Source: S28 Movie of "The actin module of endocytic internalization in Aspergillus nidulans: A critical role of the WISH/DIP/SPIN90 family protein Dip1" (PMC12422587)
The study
The authues image fluorescent reporters of F-actin and actin-associated proteins in living hyphae (the tubular fungal cells, which grow at their tips), and remove or inactivate individual proteins to test what each does in endocytosis and actin organisation.

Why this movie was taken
It examines where tropomyosin, an actin-filament-binding protein, is found in living hyphae, for comparison with general F-actin reporters such as Lifeact, which are filmed in other movies. The strain is labelled wild type ("wt") and expresses TpmA-GFP (tropomyosin tagged with GFP); the tagged protein is not fully functional, so an untagged copy is also present. No drug treatment is mentioned. Single panel with several hyphae, shown in inverted greyscale: darker means more GFP signal. The printed clock runs from 00:00 to 03:58, apparently min:sec. The label in the frame says 0.5 fps but the caption says 1 fps; 239 frames over this clock fit about 1 s per frame. No scale bar is given.

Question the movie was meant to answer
Where in the hyphae is tropomyosin-GFP signal found, what form does it take, and how does it change over time?

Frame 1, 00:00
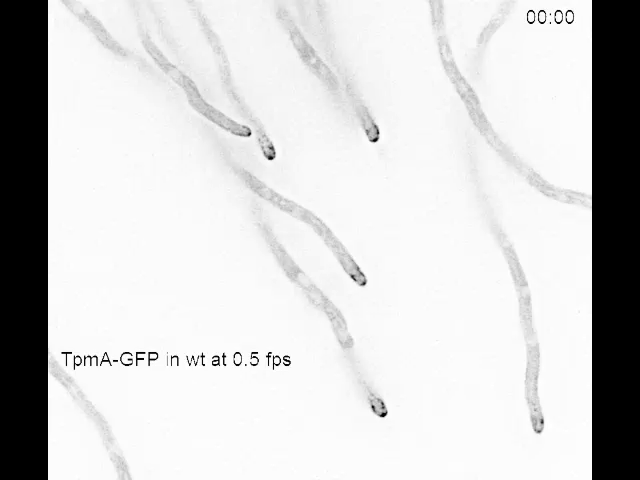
These Aspergillus hyphae grow only at their tips, where secretory vesicles deliver membrane and wall-building enzymes. In filamentous fungi generally, formins at the apex build unbranched actin cables that myosin-V uses as tracks for vesicles, which gather in an apical cluster, the Spitzenkörper. Just behind the apex, a collar of Arp2/3-built actin patches drives endocytosis and recycles membrane. In fission yeast, fimbrin and cofilin together displace tropomyosin from patches (PMC6557641), and in an earlier Aspergillus study GFP-TpmA marked cables and Spitzenkörper actin but not patches (PMC4860496). The movie asks whether TpmA follows that division here, or also appears in forms that Lifeact would report as patches. Because the tagged protein is only partly functional and shares filaments with untagged TpmA, it may under-report some structures.

At the start, TpmA is strongly polarised: all six tips in view are enriched, most with a dark focus at the extreme apex, where Spitzenkörper actin would lie, and spots along the nearby cortex. The cortical spots could be endocytic patches or short cables seen end-on; one frame cannot separate these. Behind the tips, TpmA is mostly diffuse, probably a soluble pool, with paler areas that are probably nuclei or vacuoles. No long cables are resolved, though shafts that fade out are probably leaving the focal plane.

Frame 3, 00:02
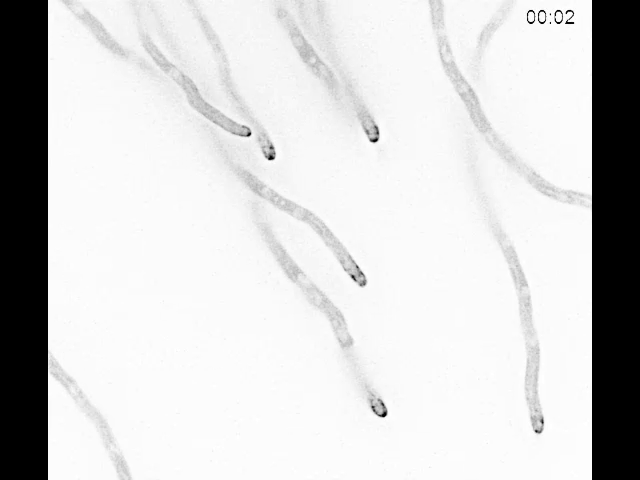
Tropomyosin stays concentrated at the same six tips, while the spots inside that zone seem to be rearranging slightly. In the central hypha, TpmA spots along the cortex just behind the apex are a little more distinct than before, and in the lowest tip they still outline the cell margin around a paler interior. This could be filaments gaining or losing TpmA, or assemblies moving through a thin focal plane. Two seconds is too short to tell these apart: in fungi generally, endocytic actin patches last roughly 10 to 20 seconds, so a patch would be expected to persist across this interval, but so would a stable cable end.

No tip has visibly advanced, which says nothing about whether growth has stopped, because Aspergillus hyphae typically extend only hundredths of a micrometre in this time. The shafts still show diffuse TpmA around pale, probably organelle-filled areas, and no long cable is resolved.

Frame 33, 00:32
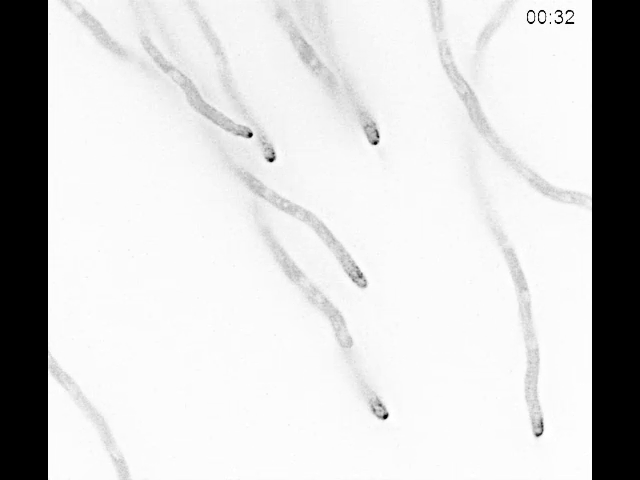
Tropomyosin is being rearranged within the tips while its polarity holds: TpmA remains at all six apices, but the spots just behind them are replaced, whereas a dark apical focus persists in several hyphae. In the leftmost tip that focus grows stronger and rounder up to about 00:30. A long-lived focus with changing spots behind it fits a constantly renewed apical assembly, probably where formin-made filaments converge near the Spitzenkörper, plus shorter-lived cortical structures. Those could be endocytic patches or short cables crossing the focal plane; without a patch marker, this cannot be settled.

The central hypha behaves differently. Its apical signal fades over the interval, and two strong flank spots behind the apex last roughly ten seconds before breaking up into many small ones. TpmA has probably left its apical filaments, although a different focal plane could contribute.

All the tips edge forward, by roughly an eighth to a third of a hyphal width, while their shafts stay in place. The central hypha advances about as much as its neighbours, so a strong in-focus TpmA focus is not required for visible extension. No shaft shows clear cables.

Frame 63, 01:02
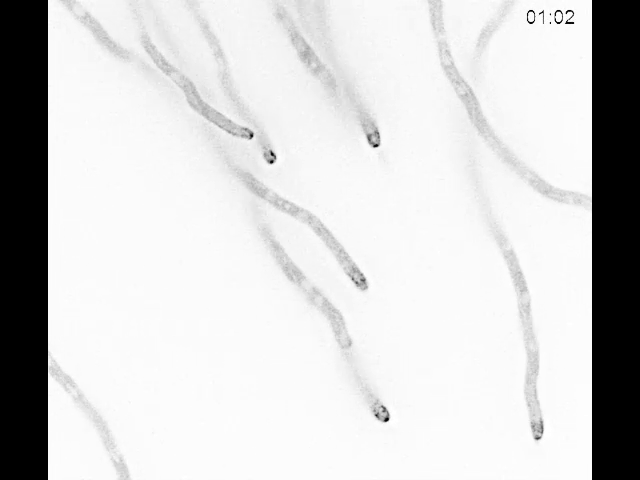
Tropomyosin stays polarised at all six growing tips, but how TpmA is organised within them changes over seconds. The leftmost tip's compact apical focus shrinks to about half its area between 00:30 and 00:50 and stays smaller, so the persistent focus I described earlier is not stable in every hypha. Its filaments may be losing TpmA or dispersing, though a slight focus shift could also dim it.

In the central hypha, TpmA forms a short streak along the cortex behind the apex from about 00:44 to 00:50, which then breaks back into spots. Its elongated shape suggests a short cable or bundle, although merged spots remain possible. The far lower tip around 00:36 to 00:50, then the upper tip from about 00:50, show a crosswise TpmA band joining the two flanks behind the apex, as a collar round the near or far cortex would in projection. Cables meeting the cortex could look similar, so position alone does not prove that TpmA joins patches.

Most tips advance by roughly a quarter of a hyphal width while their shafts stay put, so this reorganisation accompanies active growth, with the TpmA zone moving with the apex.

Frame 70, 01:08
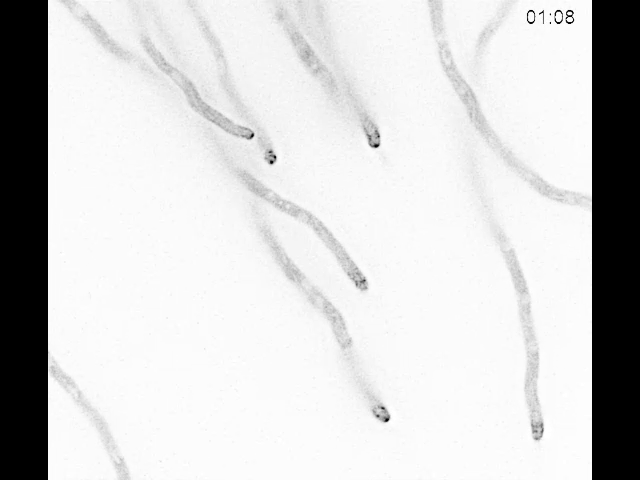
Tropomyosin keeps its place at the tips while its fine arrangement turns over within about six seconds. In the short tip beside the leftmost hypha, TpmA begins as an apical spot and an elongated flank signal around a paler centre; the flank signal narrows to a curved streak at 01:06 and has split into separate spots at 01:08. It could have been a short cable coming apart or a row of patches. The split is seen only in the last image, so it may prove to be flicker. In the central hypha, the cortical spots behind the apex change while small ones remain closer to the end.

Filaments are probably gaining and losing TpmA as they assemble, disassemble or slide. A spot fading here need not have a lifetime of only six seconds, since it may have formed earlier, so patches and short, mobile cable segments both remain possible.

The upper tip instead keeps TpmA along its apex and flanks around a paler core, so filament-bound tropomyosin there is mostly cortical. No tip measurably advances, as expected over so short a time, and the shafts remain diffuse.

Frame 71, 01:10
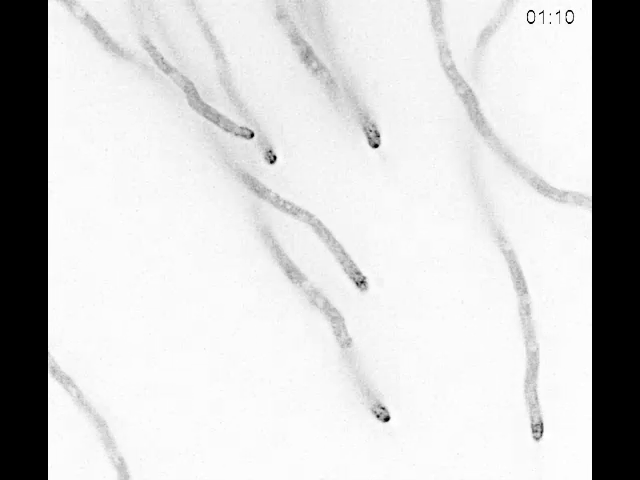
Tropomyosin stays confined to filament-rich zones at the same six tips, and the movie's own brightness change dominates these two seconds. Signal rises at once in every hypha, by roughly a tenth to more than a third, even in shafts far from any tip; TpmA cannot bind everywhere simultaneously, so this is a change in exposure, display or compression. The leftmost hypha's apical focus and the lining of its flanks look darker, but relative to the shafts the focus has not recovered, so the dimming I described earlier still stands. Spots near the central hypha's apex darken for the same reason.

Shape is safer evidence than darkness here. In the short neighbouring tip, the separate spots now partly run together along the flank nearest the apex. Neighbouring patches coming within the resolution limit, or a short cable lying along the cortex, would look the same, and higher contrast could also join them.

No tip measurably advances. The shafts remain diffuse around pale, probably organelle-filled areas, without a resolved long cable.

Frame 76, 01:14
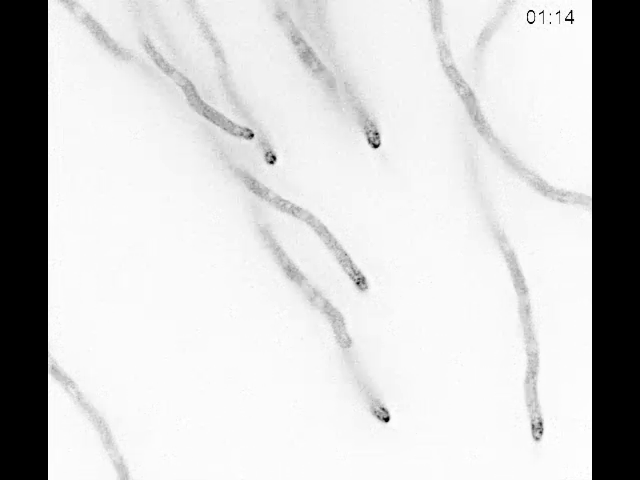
Tropomyosin stays polarised at the same six tips while its cortical part is rearranged over about four seconds. In the leftmost hypha, the TpmA lining on both flanks weakens but the apical focus stays dark, so here the focus outlasts the flank structures. In the short neighbouring tip, the spots that had partly run together now form a ring around a paler centre. That merging was therefore brief and is weak evidence for a cable. The far lower tip loses its crosswise band of TpmA behind the apex, leaving scattered spots, mostly along the flanks.

TpmA is probably joining and leaving short-lived filament assemblies at the cortex. The ring fits a patch collar seen from the tip side, but cable ends at the cortex could look the same. Several tips change together around 01:12, when video compression also changes the fine texture, so that timing need not reflect coordinated actin remodelling. The shafts remain diffuse, without a resolved cable.

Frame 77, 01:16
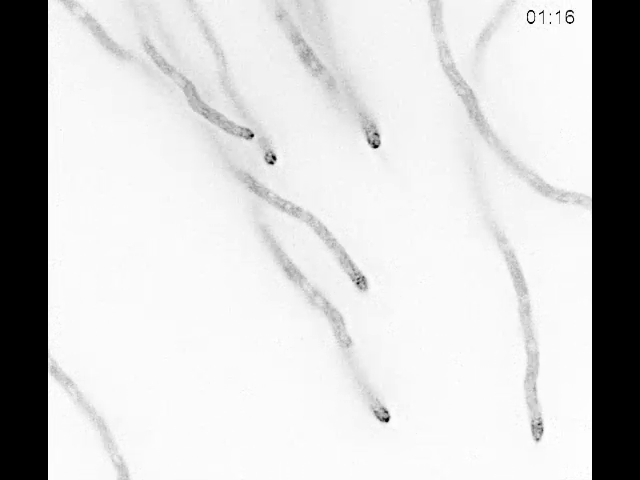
Tropomyosin holds its polarity at all six tips, and over these two seconds only its cortical assemblies shift. In the leftmost hypha, the TpmA focus stays at the extreme apex and looks slightly more compact. That supports an apical assembly that outlasts the flank structures, probably because filaments there are continually replaced. In the short neighbouring tip, TpmA still forms spots around a paler centre, now strongest on one flank, so the ring persists while its parts change in strength. In the upper tip, the dark lining of the apex and flank becomes more broken, with TpmA also crossing the paler core just behind the apex. This could be a short filament bundle or spots on the near cortex seen in projection.

These changes are close to the flicker already seen, so they do not separate patches from short cables. The shafts show a slightly streakier texture, but video compression could produce it, and no continuous cable can be followed.

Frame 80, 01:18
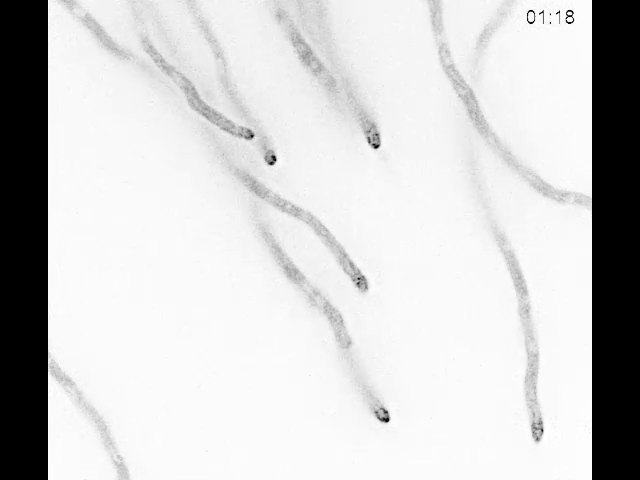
Tropomyosin stays polarised at all six tips, while its cortical assemblies shift again. In the short neighbouring tip, the TpmA ring opens: its spots on the shaft side fade into a diffuse grey, leaving the strongest ones toward the apex and one flank. Filaments on the fading side may have disassembled or lost TpmA, or moved out of focus. Unequal loss suggests the ring is a set of separate assemblies rather than one continuous structure, which fits either patches or short cable ends.

In the upper tip, TpmA again lines the apex and both flanks around a paler core, so the signal crossing that core was short-lived. The leftmost apical focus persists but looks slightly less compact.

These changes appear together as the shafts lose their streakier texture, so compression may exaggerate their abruptness, and that texture was weak evidence for cables. No tip measurably advances.

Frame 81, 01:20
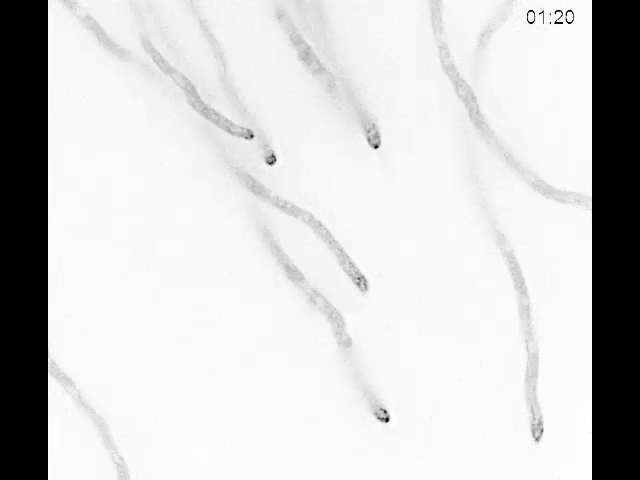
Tropomyosin stays polarised at all six tips, but signal falls at once in every hypha, back to the level seen before 01:10. Shafts far from any tip fall by as much as a quarter, so this is the end of the earlier brightness change in exposure or compression, not loss of soluble TpmA. Weak signal drops out of sight first when brightness falls, so the apparent narrowing of TpmA to the extreme apex in the upper and leftmost tips need not mean that flank filaments have disassembled. It does show that the apex holds the densest TpmA in both, as expected where formin-made filaments converge near the Spitzenkörper.

In the short neighbouring tip, TpmA is strongest around the apical rim, with thin, fainter signal extending along the flanks and partly closing the ring on the shaft side. The opening I described at 01:18 was therefore brief and may have been flicker. The thin outline hints at short filaments, but closely spaced patches could blur into it.

No tip measurably advances, and no long cable is traceable.

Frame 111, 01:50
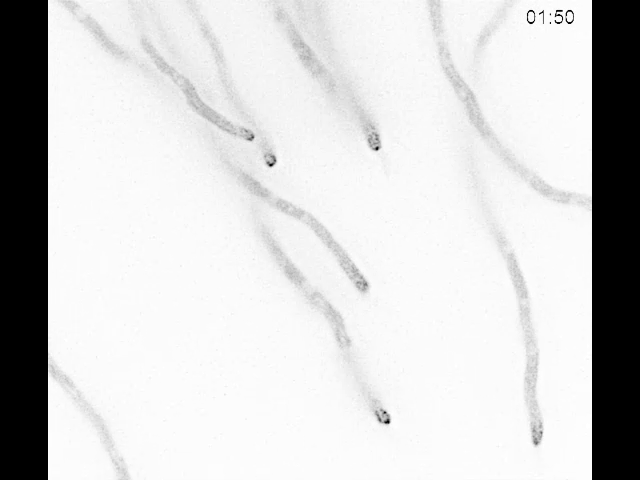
Tropomyosin keeps a lasting apical pool in the upper tip while the spots behind it are replaced over these 30 seconds. Its dark TpmA focus stays at the extreme apex as the spots and flank lining keep changing, so the apical assembly outlasts its surroundings, probably through continual filament renewal. Other tips are less consistent. The leftmost hypha loses its compact focus by about 01:30, leaving smaller spots near the end. In the central hypha, TpmA gathers at its apex around 01:34 to 01:40, then spreads back into scattered cortical spots, so the paler apex I noted there earlier is not fixed. In the short neighbouring tip, TpmA passes from a ring to separate spots, a compact cluster and an open ring again, which fits short-lived assemblies, either patches or brief cables.

The far lower tip advances by about a third of a hyphal width, the upper, lower and central ones by less, carrying TpmA with them; the leftmost barely moves. The shafts keep the grey level they had at 01:20 but lose sharpness, so a slow focus shift may contribute to the fading. No long cable is resolved.

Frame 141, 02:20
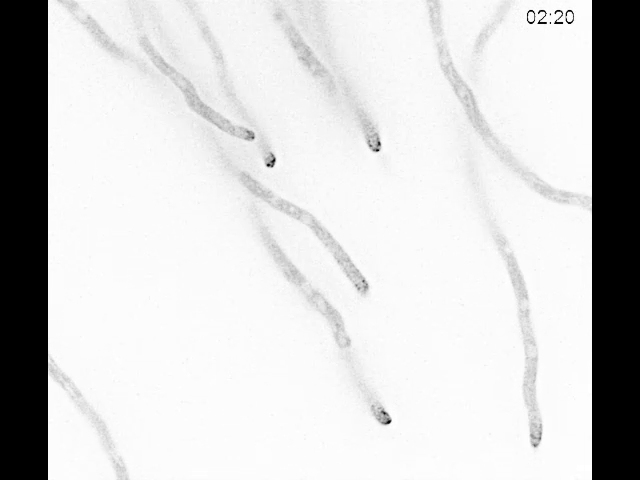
Tropomyosin keeps its apical enrichment at all six tips for another half minute while the assemblies within it are replaced. In the short neighbouring tip, TpmA goes from an open ring to separate spots, then to a few strong spots around a paler centre, and ends as a tight cluster. In the leftmost hypha, a strong apical focus returns around 02:00 to 02:02, TpmA spreads to the flanks around 02:04, then narrows back to the end. This repeated return to the apex fits filaments being renewed at a stable site, though focus shifts could contribute.

The central and far lower tips have their weakest, most scattered TpmA around 01:56 to 02:10, then begin to regain spots. The shafts are also least sharp around 01:50 to 02:00, so a slow focus shift could account for part of this dip. The tips advance little, less than in the previous half minute for the lower two and slightly for the upper one, yet TpmA turnover continues, so it is not simply a consequence of tip displacement.

In the shafts, soluble TpmA outlines rounder pale compartments, probably nuclei or vacuoles that exclude it. Faint streaks in the leftmost shaft are too brief to identify as cables.

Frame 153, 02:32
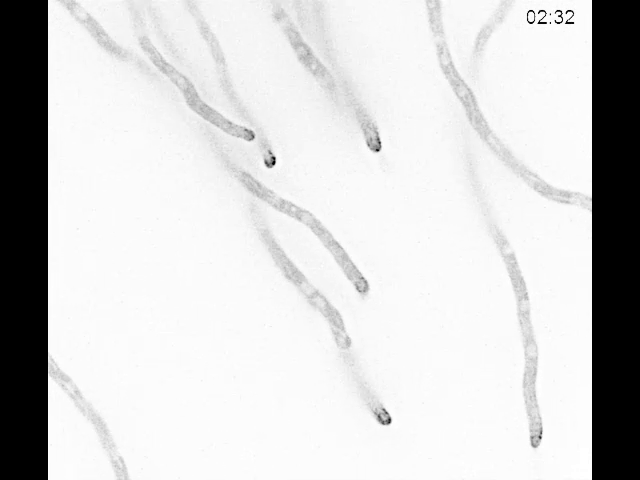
Tropomyosin keeps its hold on all six apices, but over these 12 seconds several tips shift TpmA from the extreme end to the surrounding cortex. The clearest case is the lower tip ahead of the central hyphae: TpmA starts as a strong apical spot with weaker flank signal, and by about 02:26 forms a ring around a paler centre that lasts to the end. Several seconds of persistence makes this more than flicker; apical filaments probably lose TpmA while cortical ones gain it, although a small focus shift could also expose the ring.

In the short neighbouring tip, the tight cluster opens, and TpmA concentrates along one flank around 02:26 to 02:28 before separating again into spots. That brief crescent could be a short cable or merged patches. The leftmost tip also gains a crescent along its apical rim at about 02:28, which pales into separate spots by 02:32. The upper tip briefly shows crosswise TpmA bands, then mainly lines its flanks and apex.

No tip clearly advances. The shafts keep diffuse TpmA around pale compartments, without a traceable cable.

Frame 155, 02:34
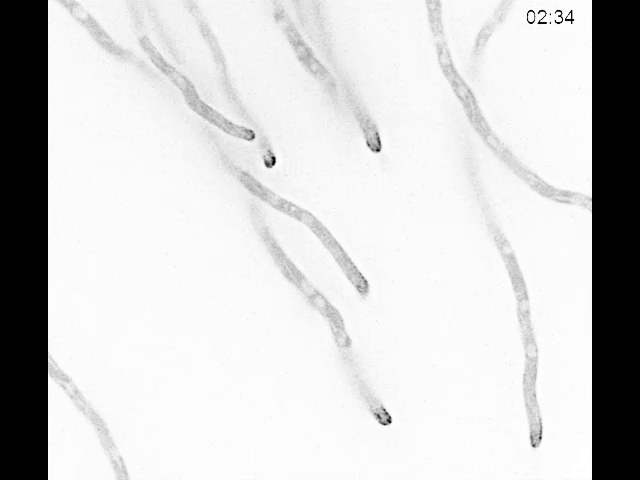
Tropomyosin stays polarised at all six tips, and over these two seconds its filament-bound signal looks more cortical in several of them. In the upper tip, TpmA lines the apex and both flanks more sharply around a paler core, with a row of small spots along one flank. The central hypha shows a similar beaded row just behind its apex. Beading suggests closely spaced separate assemblies, which fits endocytic patches slightly better than one smooth cable, although a cable unevenly coated with TpmA could look the same.

In the short neighbouring tip, the spots along one flank partly merge into a stronger patch of signal, while the lower tip's ring becomes less distinct as its centre darkens. TpmA may be joining new filaments there, but a small focus shift would have similar effects, and most of these changes are close to earlier flicker. No tip measurably advances, and the shafts remain diffuse without a traceable cable.

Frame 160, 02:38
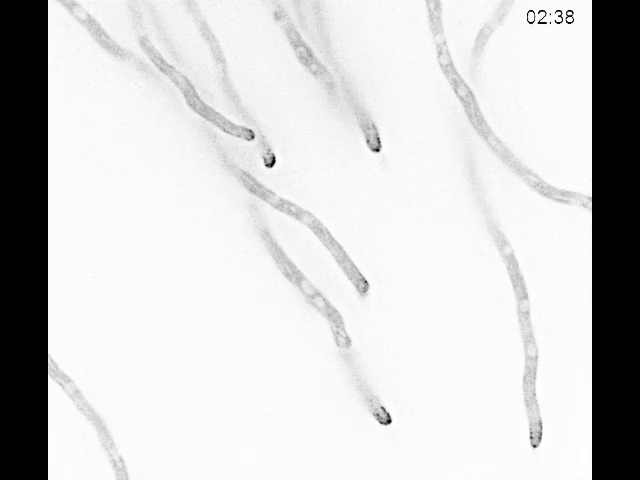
Tropomyosin stays polarised at all six tips, and over these four seconds the main change is another redistribution within the apical zone. In the short neighbouring tip, TpmA that was concentrated along one flank comes to outline a paler centre, and ends as a strong crescent around the apex with weaker signal on the shaft side. This change builds over three successive images, so the one-sided enrichment was temporary. Filaments there are probably gaining and losing TpmA around a persistent apical zone, although slight tilt or focus drift could shift which part of the cortex is seen.

In the central hypha, the beaded row along one flank gives way to one stronger TpmA spot, either a new assembly or several beads merging, so the row is weaker evidence for lasting separate structures. In the upper tip, TpmA still marks the apex and both flanks, and the spots along one flank stay separate. Their persistence modestly favours discrete cortical assemblies over a smooth cable, but does not identify them as endocytic patches.

No tip measurably advances. Soluble TpmA still outlines pale, probably organelle-filled compartments in the shafts, with no traceable cable.

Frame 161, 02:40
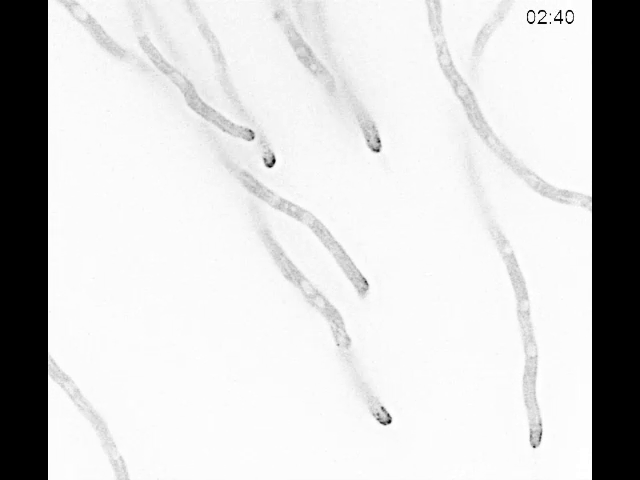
Tropomyosin stays polarised at all six tips, and over these two seconds its bound signal looks more clearly arranged around the cortex. In the short neighbouring tip, the TpmA crescent persists as a cup around the apex and both flanks, open toward the shaft. It has therefore outlasted a single frame, which suggests that filaments are densest near the growing end. In the leftmost tip, the apical focus gives way to small spots along the rim, and the lower tip shows separate spots around a paler centre. The upper tip keeps its row of spots along one flank, modestly strengthening the case for discrete cortical assemblies, either patches or short cable ends.

The shafts pale together and fine detail sharpens, as at 01:20, so compression or exposure may account for some of this contrast; it is not good evidence that soluble TpmA has been lost or newly bound. No tip measurably advances, and no long cable is traceable.

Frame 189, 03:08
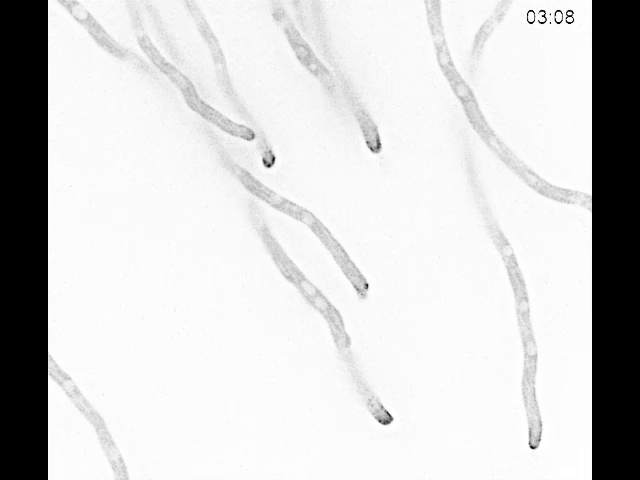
Tropomyosin stays polarised at all six tips, and over these 28 seconds its apical distribution outlives the individual spots that compose it. In the short neighbouring tip, the TpmA cup becomes a closed ring by about 02:48 and keeps a paler centre to the end, while the strongest parts of its rim change. Filaments are probably renewed continually within a stable cortical zone, as expected for a patch collar seen partly end-on, though cable ends at the cortex remain possible.

The central hypha shows both turnover and persistence. Its flank spot fades by 02:44; from 02:46 another appears nearer the apex and stays at that site to 03:08, dimming around 03:00 and then strengthening. At first it lies at one end of a thin TpmA arc crossing the hypha, with a blurred apex ahead, which looks like a tilted collar cut by the focal plane. More than 20 seconds in one place fits a long-lived or repeatedly rebuilt cortical assembly better than a cable passing through.

Elsewhere TpmA moves toward the apex. The far lower tip ends with signal mainly around the extreme apical rim, and the lower tip's paler centre fills in as its apex darkens. Shafts slowly sharpen, so a focus shift contributes. The tips barely advance, and no long cable is traceable.

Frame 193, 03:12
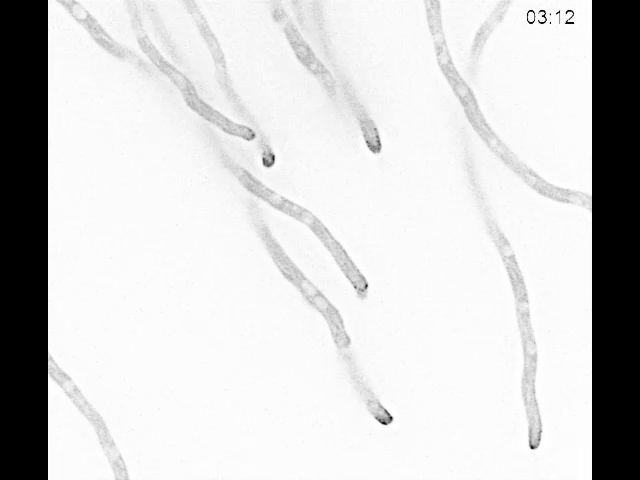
Tropomyosin stays polarised at all six tips, while over these four seconds its bound signal is redistributed among small cortical assemblies. In the central hypha, the strong one-sided TpmA spot holds its place and dims only slightly, while smaller spots come to line an arc across the hypha just behind the blurred apex. That persistence supports a lasting or repeatedly rebuilt cortical site, and the arc again looks like a collar cut obliquely. In the upper tip, TpmA becomes less concentrated at one side of the apex and forms rows of separate spots along both flanks around a paler core. The two-sided beading favours discrete assemblies over one smooth cable, without identifying them as endocytic patches.

In the short neighbouring tip, the ring is strongest at 03:10 and fainter, with a greyer centre, at 03:12. Filaments there may have gained and then lost TpmA, although a slight focus shift could do the same. No tip measurably advances, and the shafts show only diffuse TpmA without a traceable cable.

